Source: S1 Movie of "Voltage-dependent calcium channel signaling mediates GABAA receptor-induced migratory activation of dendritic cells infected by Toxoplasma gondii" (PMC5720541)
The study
The authors work with mouse bone marrow-derived dendritic cells, immune cells that the parasite Toxoplasma can infect and travel in. They ask whether calcium signalling and the neurotransmitter GABA are connected in these cells, and whether this matters for cell movement.

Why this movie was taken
It is a live calcium recording of cultured dendritic cells on a glass-bottom dish; no infection is mentioned for this movie. The cells carry a fluorescent calcium indicator (the caption says Fluo-4/AM, 3 µM; the methods and related figure say Fluo-8H/AM, 2 µM), shown in pseudocolour for fluorescence intensity. Buffer flows over the cells; GABA (10 mM) is perfused after 3 min and ATP (50 µM), a reference stimulus, after 6.5 min. Single panel, 240 frames, about 2.5 s apart; the printed clock runs from 0.00 to 10.02 min. The meaning of the coloured strip at the left edge is not stated. No scale bar is described.

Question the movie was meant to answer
Does cytosolic calcium in dendritic cells change when GABA or ATP is perfused, and if so in which cells, when and for how long?

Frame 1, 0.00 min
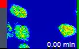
These dendritic cells are at rest, before any stimulus. A resting immune cell typically holds free cytosolic calcium near 100 nM, roughly ten-thousandfold below the medium, because pumps export calcium or load it into the endoplasmic reticulum. A stimulus can therefore raise it within seconds by opening plasma membrane channels or releasing the store.

The experiment tests two such stimuli. GABA opens GABA-A receptors, which are chloride channels. If these cells keep enough internal chloride, chloride would leave, depolarise the membrane and might open voltage-gated calcium channels; that chain is a hypothesis here. ATP is the reference: in other work it acts through P2X channels, which admit calcium, and P2Y receptors, which release stored calcium via IP3.

Three whole cells and parts of others at the field edges give low-to-intermediate indicator signal, so they have loaded and retained dye, which suggests intact membranes. The isolated cell reads somewhat higher than its neighbours, but a single-wavelength dye cannot separate higher calcium from more dye or a thicker cell body, so each cell must be its own baseline. The mottling within cells is probably noise rather than local calcium release. Faint thin extensions near the clustered cells may be dendrites. One frame cannot show whether calcium already fluctuates spontaneously.

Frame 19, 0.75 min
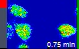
Before any stimulus, most of the dendritic cells hold cytosolic calcium near rest, but the middle cell of the cluster already shows slow activity. Its signal climbs by roughly 40% over about half a minute, peaks near 0.55 min and has lost about half of that gain by 0.75 min. A slow calcium entry or release that pumps then clear would look like this. The isolated cell stays at its somewhat higher level and the upper cell dims a little, so a shared cause such as a change in illumination is unlikely. The mottling rearranges from one moment to the next without any spot persisting or spreading, which supports reading it as noise.

The middle cell also changes shape as it brightens, broadening at one end and tapering at the other, probably through the actin remodelling typical of immature dendritic cells. That redistributes cytoplasm and dye, so thickness or focus could explain part of the brightening without any calcium rise. No cell shows a sharp transient. A convincing GABA response must be faster or larger than this slow wave, or shared by several cells.

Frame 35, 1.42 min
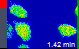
The middle cell of the cluster probably raises its cytosolic calcium spontaneously, well before GABA arrives. Its signal first sinks below its 0.75 min level and stays low until about 1.25 min. It then climbs, mostly within the last 7 s, across nearly the whole cell body. Because the outline changes little during this rise, thickness explains it less well than it explained the earlier, slower wave, although a focus shift remains possible. A small release from the endoplasmic reticulum or a brief calcium entry, spreading through the cytosol, would fit the speed; in other work immature dendritic cells show IP3-receptor-dependent calcium oscillations (PMC10511199).

Other cells are active too. The neighbour at the cluster's edge brightens by about half between 0.84 and 1.13 min and is back by 1.17 min, while the middle cell is low. At the opposite field edge, another cell shows more of its body and a stronger signal from about 1.3 min. Too little of either is visible to separate movement from calcium. The upper and isolated cells hold near their baselines, so the rise is not a field-wide change in illumination or flow.

Unstimulated activity thus differs between cells, and a GABA response must exceed such rises.

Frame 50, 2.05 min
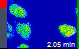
The middle cell of the cluster completes a spontaneous calcium transient with no stimulus present. Its signal peaks at about 1.45 to 1.55 min across almost the whole cell body, then declines steadily over about half a minute, losing roughly half its height by 1.75 min and ending below its pre-rise level by 2.05 min. The return strengthens the calcium reading: the signal drops far more than the outline changes and the isolated cell holds steady, although a local focus change cannot be fully excluded.

The fall probably reflects SERCA pumps reloading the endoplasmic reticulum and plasma membrane pumps exporting calcium once release or entry stops. The source of the rise remains unknown.

The upper cell brightens by about a fifth at 1.5 to 1.7 min, slightly after the middle cell, then settles. This could be a weak accompanying rise, but a small shared focus change would look similar. The cell at the opposite edge shows less of itself again over the same interval, so movement, calcium or both may be involved. A lone transient after GABA would therefore be weak evidence; timing and synchrony across cells will matter.

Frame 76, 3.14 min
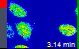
The middle cell of the cluster raises its cytosolic calcium again, just as GABA is due, but the timing does not yet tie the two together. After its 1.5 min transient this cell stays low from 2.05 to about 2.8 min, then climbs across most of its body, already partly up at 2.97 min and clearly higher at 3.14 min. The rise therefore seems to begin before the nominal 3 min switch, and perfused GABA would also need time to reach the cell. Another spontaneous release or entry is the simpler reading; GABA could still add to it. The outline also becomes fuller, so thickness or focus may contribute.

The cell at the opposite edge also reappears and brightens abruptly at about 2.93 min, again before the switch, much as it did near 1.4 min. The upper cell brightens only slightly, within its earlier range, and the neighbour at the cluster's edge stays low. The isolated cell dims by about a tenth at 2.1 to 2.5 min as it becomes more oval, then recovers part of this. The sliver of cell below the cluster brightens at 3.14 min, but did so at 2.22 min too. A GABA effect would be more convincing if several cells now rise together.

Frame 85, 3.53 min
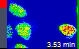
The dendritic cells now show the first activity that could be a GABA response: two raise cytosolic calcium within about half a minute of the nominal switch, one after the other. The middle cell of the cluster climbs steeply after 3.23 min, peaks across most of its body at about 3.32 to 3.36 min, and has lost about half of this rise by 3.53 min. This steep phase adds to the rise already under way, so GABA may have boosted a spontaneous event, or the event simply ran its course.

The isolated cell is stronger evidence. After three minutes without a large transient, and still near baseline at 3.40 to 3.44 min, it rises sharply from 3.48 min with little change in outline. Channel entry or store release could act this fast; the dye cannot distinguish them. Staggered timing would fit different thresholds or GABA arrival times, though coincidence or a mechanical effect of perfusion remains possible.

The upper cell and the neighbour at the cluster's edge are just beginning to brighten at 3.48 to 3.53 min, too slightly to count yet. The cell below the cluster exposes more of its body, so its brightening is ambiguous.

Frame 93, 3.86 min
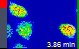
Most of the visible dendritic cells now raise cytosolic calcium together, presumably while GABA is flowing, which is the best evidence so far for a GABA response. The isolated cell climbs to its highest level at about 3.6 to 3.7 min, then eases and is roughly halfway down by 3.86 min, with its outline almost unchanged. The neighbour at the cluster's edge doubles its signal by 3.61 min, holds it until 3.78 min and is faint again by 3.86 min. The upper cell steps up at about 3.56 min, in the same few seconds, then climbs further to about half above its baseline by 3.86 min. The cell at the opposite edge reappears at the same time.

Shared starts within about 5 to 8 s in separated cells are unlike the middle cell's earlier lone transients. Different peak times argue against illumination or focus alone, and the middle cell is falling overall, with only a small shoulder near 3.6 min. A spontaneous coincidence or a mechanical effect of changing the solution remains possible. A pulse that fades under a maintained stimulus could reflect receptor desensitisation, closing calcium channels or limited store release, with pumps then clearing the calcium.

The partial cell below the cluster dims as less of it remains visible.

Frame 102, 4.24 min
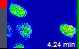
The dendritic cells are clearing their calcium, and the responses end even though GABA is presumably still present. The upper cell peaks at about 3.9 min, starts to fall by 3.99 min and is near its earlier range by about 4.11 to 4.20 min, so its rise was a brief transient rather than a new plateau. The isolated cell, which peaked earlier, has lost most of its gain by about 4.03 to 4.11 min. Measured at half height the two transients last about equally long, some 20 s, so the cells differ more in when they peak than in how long their calcium stays high. With both outlines nearly constant, falling calcium is likelier than shape change. The overlapping declines could include a shared focus shift, but the different peak times do not fit that alone.

The middle cell sinks to its lowest level so far, dimming most on one side and keeping a brighter patch opposite. Uneven thickness, as part of the cell flattens, probably explains this better than sustained local calcium. No second shared rise appears, so any GABA effect looks transient.

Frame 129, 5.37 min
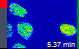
The dendritic cells stay close to their resting calcium for over a minute, presumably with GABA still flowing, so no plateau or second synchronous response develops. The isolated cell dips slightly, then creeps up by about a fifth by 5.37 min, well short of its earlier transient. The upper cell drifts within its usual range.

The middle cell changes most, but slowly: from its low near 4.4 min it brightens by about half over some 45 s, then holds that level from about 5.0 min to 5.37 min. Its outline fills in and the previously dim side recovers signal over the same period, so re-spreading or re-thickening may explain much of this. A calcium transient would be expected to turn down again, and this rise does not, so it is probably a slow shift in shape or baseline rather than another firing of the cell.

The near-simultaneous rises after 3.48 min thus remain the only event that several cells clearly share. Quiet cells could reflect desensitised receptors or simply the end of spontaneous events; ATP will test whether they can still respond.

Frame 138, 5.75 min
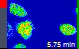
The middle cell of the cluster raises its cytosolic calcium again, more than two and a half minutes after the nominal GABA switch and before ATP is due. Its signal changes little until about 5.50 min, then climbs over some 12 s, first toward the cell's interior and then across most of the body. The edge roughens and puts out small projections, probably ruffles, so thickening may contribute, but the outline changes too little to explain the whole rise easily.

This is a clear transient, unlike the slow brightening before 5.0 min, which now looks more like shape change. The cell has now risen several times at intervals of roughly one to two and a half minutes, some before GABA. In other work immature dendritic cells show calcium oscillations that depend on IP3 receptors (PMC10511199), so slow, irregular store release and refilling would fit, and GABA need not have caused the 3.3 min peak.

The upper cell brightens slightly near 5.66 min and the cell at the opposite edge reappears from 5.62 min, so a weak accompanying change or a small focus shift is possible. The isolated cell eases after a small rise and the edge neighbour fades, so this is not a response shared by all cells.

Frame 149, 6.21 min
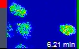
The middle cell of the cluster ends its latest clear calcium transient and returns to its low level before ATP is due. Its signal is still high across the cell's interior at 5.83 min, though one side has already dimmed, then keeps falling over most of the body until it levels off by about 6.1 min. The fall takes some 20 s from the peak, somewhat quicker than the half minute it needed after its 1.5 min transient, before GABA. GABA has therefore not obviously slowed clearance. The difference could lie in a smaller load, a shorter release or faster pumping.

The cell broadly keeps its area during the fall, then loses its taper and rounds slightly, so shape change alone is a poor explanation. The upper cell and the partial cell below dim modestly too, and the sliver at the opposite edge disappears by 5.95 min. Movement, or a slight focus change, could contribute, but the isolated cell holds steady.

With no whole cell now in a large transient, an ATP response should be easier to recognise.

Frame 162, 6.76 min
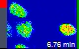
The dendritic cells begin to raise cytosolic calcium together again, within seconds of the nominal ATP switch at 6.5 min. The neighbour at the cluster's edge responds most sharply: still faint at 6.47 min, it is bright across its visible part by 6.59 to 6.63 min, fades by 6.68 min and is faint again by 6.76 min. The isolated cell instead climbs progressively to its highest level of this interval, about a third above its start, with little change in outline. The middle cell rises by about half, the upper cell by about a quarter, and the partial cell below also brightens.

Starts clustered at about 6.5 to 6.6 min fit a common cause better than the middle cell's lone rhythm, although that cell was already creeping up from about 6.3 min. The first ATP to arrive, acting on purinergic receptors, could do this; so could the mechanical disturbance of switching solutions, or spontaneous activity. If it is ATP, the brief pulse could reflect fast-desensitising P2X entry or a small store release, and the slower climb continuing P2Y-driven release; the dye cannot tell. A focus shift might add to the modest rises, but the edge neighbour fades while others brighten.

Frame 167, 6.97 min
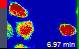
The dendritic cells now mount a steep, shared calcium response, the clearest sign yet that ATP has reached them. The modest rises begun near 6.5 min persist in the upper and middle cells to 6.88 min; both step up at 6.93 min. By 6.97 min the upper cell reaches the display ceiling across most of its body, and much of the middle cell's interior does too. The isolated cell, already climbing, also saturates, so the full peaks of these cells are hidden. The edge neighbour, the partial cell below and a sliver at the opposite edge brighten together.

Separated cells jumping within about 5 s fits arriving ATP better than signalling from cell to cell. P2X entry, P2Y-driven store release or both could be this fast; in other work ATP raises calcium in bone marrow-derived dendritic cells even without external calcium, so stores can suffice (PMC10511199). Little change in outline argues against shape change. The middle cell's dimmer rim probably reflects thinner cytoplasm.

The jump comes about 28 s after the nominal switch. The shared rise after GABA also began about half a minute after its own switch, so a common perfusion delay may apply to both. That strengthens the GABA case, and makes the earlier small rises near 6.5 min harder to credit to full-strength ATP.

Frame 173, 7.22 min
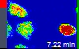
The dendritic cells start clearing the calcium they raised together, presumably while ATP is still flowing, so most of the shared peak lasts only seconds. The middle cell leaves its peak first, by 7.01 min, and declines to a low-to-intermediate level by 7.22 min. The upper cell stays near the display ceiling until about 7.09 min, then falls mainly by 7.18 min, keeping its strongest signal toward one side. The edge neighbour and the partial cell below also dim. Outlines barely change, which favours falling calcium over shape change.

Decay under a maintained agonist could reflect P2X desensitisation, emptying stores or P2Y receptor shutdown, letting pumps outpace supply. In other work, dendritic cells also degrade ATP with the surface enzyme CD39, though perfusion should replenish it.

The isolated cell remains saturated until about 7.18 min and only begins to ease at 7.22 min. Continued store-operated entry or slower pumping could explain this, but its higher baseline and clipping may hide an earlier decline.

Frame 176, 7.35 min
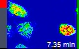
The dendritic cells keep clearing the ATP-evoked calcium, and the slowest of them, the isolated cell, now clearly joins in. Much of its body stays at the display ceiling until about 7.26 min, then most of it drops below by 7.35 min. Because clipping hides the true peak, a higher peak or dye load could delay this exit as easily as longer calcium entry or slower pumping.

The middle cell falls from low-to-intermediate to low signal, back at its level before the ATP switch. Its ragged outline probably reflects thin margins dropping toward background rather than retraction. The upper cell declines steadily to an intermediate level and loses its brightest patches, which argues against sustained local release there. The edge neighbour becomes faint and the partial cell below dims.

A slight focus shift could add to this shared dimming, but the staggered order favours each cell pumping calcium out or into stores at its own pace. No second rise appears, though ATP is presumably still flowing.

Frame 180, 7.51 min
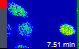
The dendritic cells enter the late phase of recovery from ATP, with pumping still outpacing calcium supply although ATP presumably continues to flow. The upper cell keeps declining across its whole body without a pause and by 7.51 min is slightly below its level before the ATP switch. The isolated cell drops from just under the display ceiling to an intermediate level, close to its pre-ATP baseline, and is still easing at 7.51 min. Neither cell settles on a raised plateau, so any continuing entry, such as store-operated entry, is too weak to hold the signal up.

Once its fall is visible, the isolated cell clears calcium quickly, so its late exit fits a higher hidden peak or longer supply better than sluggish pumps. The middle cell drops below the lowest level it had shown before ATP, so its earlier floor was not the bottom of its range. Vigorous pumping after a large load could do this, but dye loss, thinning or a small focus change could too, since the edge neighbour and the partial cell below also fade. The two brighter cells keep their outlines.

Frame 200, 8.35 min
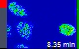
The dendritic cells settle at a low signal and stay there for most of a minute, with no new transient in any cell although ATP is presumably still flowing. They settle below, not at, their level just before ATP: the upper cell reads about a quarter lower, the middle cell about a third lower, and the isolated cell slightly lower. The isolated cell finishes its tail by about 7.8 min and then recovers a little; the upper cell slips until about 7.7 min and then only flickers. Because the drop came with the recovery, within about half a minute, slow bleaching cannot easily explain it. Extra calcium export after a large load, loss of dye from the cells or thinning are possible; the isolated cell's edge stays equally sharp, which argues against a simple loss of focus there.

Supply and pumping appear balanced again, without a visible ATP plateau or oscillations. Desensitised receptors, or stores still refilling, could explain this.

The middle cell launches no further spontaneous transient, but this silence, under a minute and a half after its ATP peak, is too short to show that ATP reset its rhythm. Its margin becomes patchier, probably from spreading or thinning. The edge neighbour's faint flicker is no clear response.

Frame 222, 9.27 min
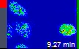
The dendritic cells keep their calcium signal low, still below its level before ATP, for another 55 s, so no second response to ATP appears even though it is presumably still present. The isolated cell holds its higher level and spreads slightly. The upper cell brightens by about a fifth near 8.95 to 9.1 min and settles again, far short of its ATP response. Pumping evidently still matches leak and entry more than two minutes after the shared peak, which fits desensitised receptors or incompletely refilled stores.

The middle cell again launches no whole-cell transient. Its quiet spell now approaches the longest gap between its earlier spontaneous starts, so ATP may have drained its stores or delayed its rhythm, but one irregular cell cannot prove it. From about 8.8 min it keeps a slightly brighter region on the side away from the edge neighbour, with no spread. Thicker cytoplasm there is likelier than sustained local release, because calcium would probably even out within seconds in so small a cell.

The edge neighbour and the partial cell below show slightly more of themselves by 9.27 min, probably through movement or spreading rather than a calcium response.

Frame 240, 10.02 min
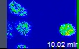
The dendritic cells end the recording with low calcium signals, three minutes after their shared ATP peak and with no second shared response. The isolated cell stays at its higher level and the upper cell only flickers, so pumping still balances leak and entry. Small isolated changes remain: the cell at the opposite edge shows itself briefly at 9.52 to 9.56 min, and the partial cell below brightens between about 9.65 and 9.95 min, then shrinks back. Movement or shape change probably explains both, though a small spontaneous rise is possible.

The middle cell rounds up and loses its ragged margin by 10.02 min. Its signal rises by only about a sixth near 9.8 to 9.95 min and falls back, so thickening explains this better than a new transient. Its quiet spell now exceeds its longest earlier gap between spontaneous starts, making store depletion or a delayed rhythm after ATP somewhat likelier, though chance remains possible.

Overall, ATP evokes a brief, synchronous calcium rise. For GABA, the best evidence is that the isolated cell, the upper cell and the edge neighbour all start to rise within a few seconds, about half a minute after the switch; the middle cell's spontaneous cycling makes its own peak uninformative.

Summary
Dendritic cells keep cytosolic calcium low by pumping it out or into the endoplasmic reticulum, so brief channel opening or store release produces a transient that pumps then clear. Before any stimulus the middle cell of the cluster is already active, with a slow wave peaking near 0.55 min and a clear transient near 1.5 min. It rises again from about 2.95 min (peak about 3.3 min) and near 5.7 min. About half a minute after the nominal GABA switch at 3 min, three other cells start to rise within seconds of each other: the isolated cell from 3.48 min (peak about 3.7 min), the edge neighbour from 3.5 min (over by 3.86 min) and the upper cell from about 3.56 min (peak about 3.9 min). Most of this is cleared by 4.1 min. Modest shared rises begin near the nominal ATP switch at 6.5 min, and all cells jump together at 6.97 min. The middle cell falls first, from 7.01 min, the upper cell mainly by 7.18 min and the isolated cell by 7.35 min. All settle below their pre-ATP levels, with no second shared response through 10.02 min. Desensitised receptors or limited store release could explain these brief responses, but the dye cannot identify the calcium source.

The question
The movie answers it clearly for ATP and suggestively for GABA. ATP is followed by a shared rise at 6.97 min in all three whole cells and the partial cells, lasting seconds to about half a minute before most recovery; the frames from 6.93 to 7.51 min show it. For GABA, the near-synchronous starts at 3.48 to 3.56 min in the isolated, upper and edge cells are the evidence. Each pulse lasts roughly 15 to 20 s, and the isolated and upper cells rise more than at any time before ATP. Their delay after the switch, about half a minute, matches the delay of the main ATP jump, as a shared perfusion lag would predict. The middle cell's peak comes slightly earlier, starts before GABA and recurs without a new stimulus, so it does not count. With so few cells, no vehicle switch, some coincident small changes without any stimulus (near 1.5 and 5.65 min) and unknown arrival times, one movie cannot establish that GABA caused these rises.

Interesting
First, the middle cell produces spontaneous transients at irregular intervals of roughly one to two and a half minutes and none after ATP. In other work immature dendritic cells show IP3-receptor-dependent calcium oscillations (PMC10511199), so this could be slow store cycling that ATP drains or delays. I am fairly confident of the transients, less so of the silencing. Long unstimulated recordings, with and without ATP, calcium-free buffer or the SERCA blocker thapsigargin, would test it.

Second, the cells recover from ATP in a staggered order, the isolated cell last. Receptor makeup or store-operated entry may differ between cells, but clipping and dye load could mimic this, so my confidence is moderate. Ratiometric imaging with P2X, P2Y or Orai blockers would help.

Third, the cells dim slowly before ATP but drop in a step during recovery from it, between about 7.3 and 7.7 min, ending about a quarter lower in the upper cell, a third lower in the middle cell and about a tenth lower in the isolated cell than just before ATP (display scale). Steady bleaching does not fit a step. Stronger calcium export after the load, dye loss through ATP-opened pores, thinning or a partial focus change are possible; I am confident of the step, not its cause. A volume dye, a P2X7 blocker and end-point ionomycin calibration could separate them.

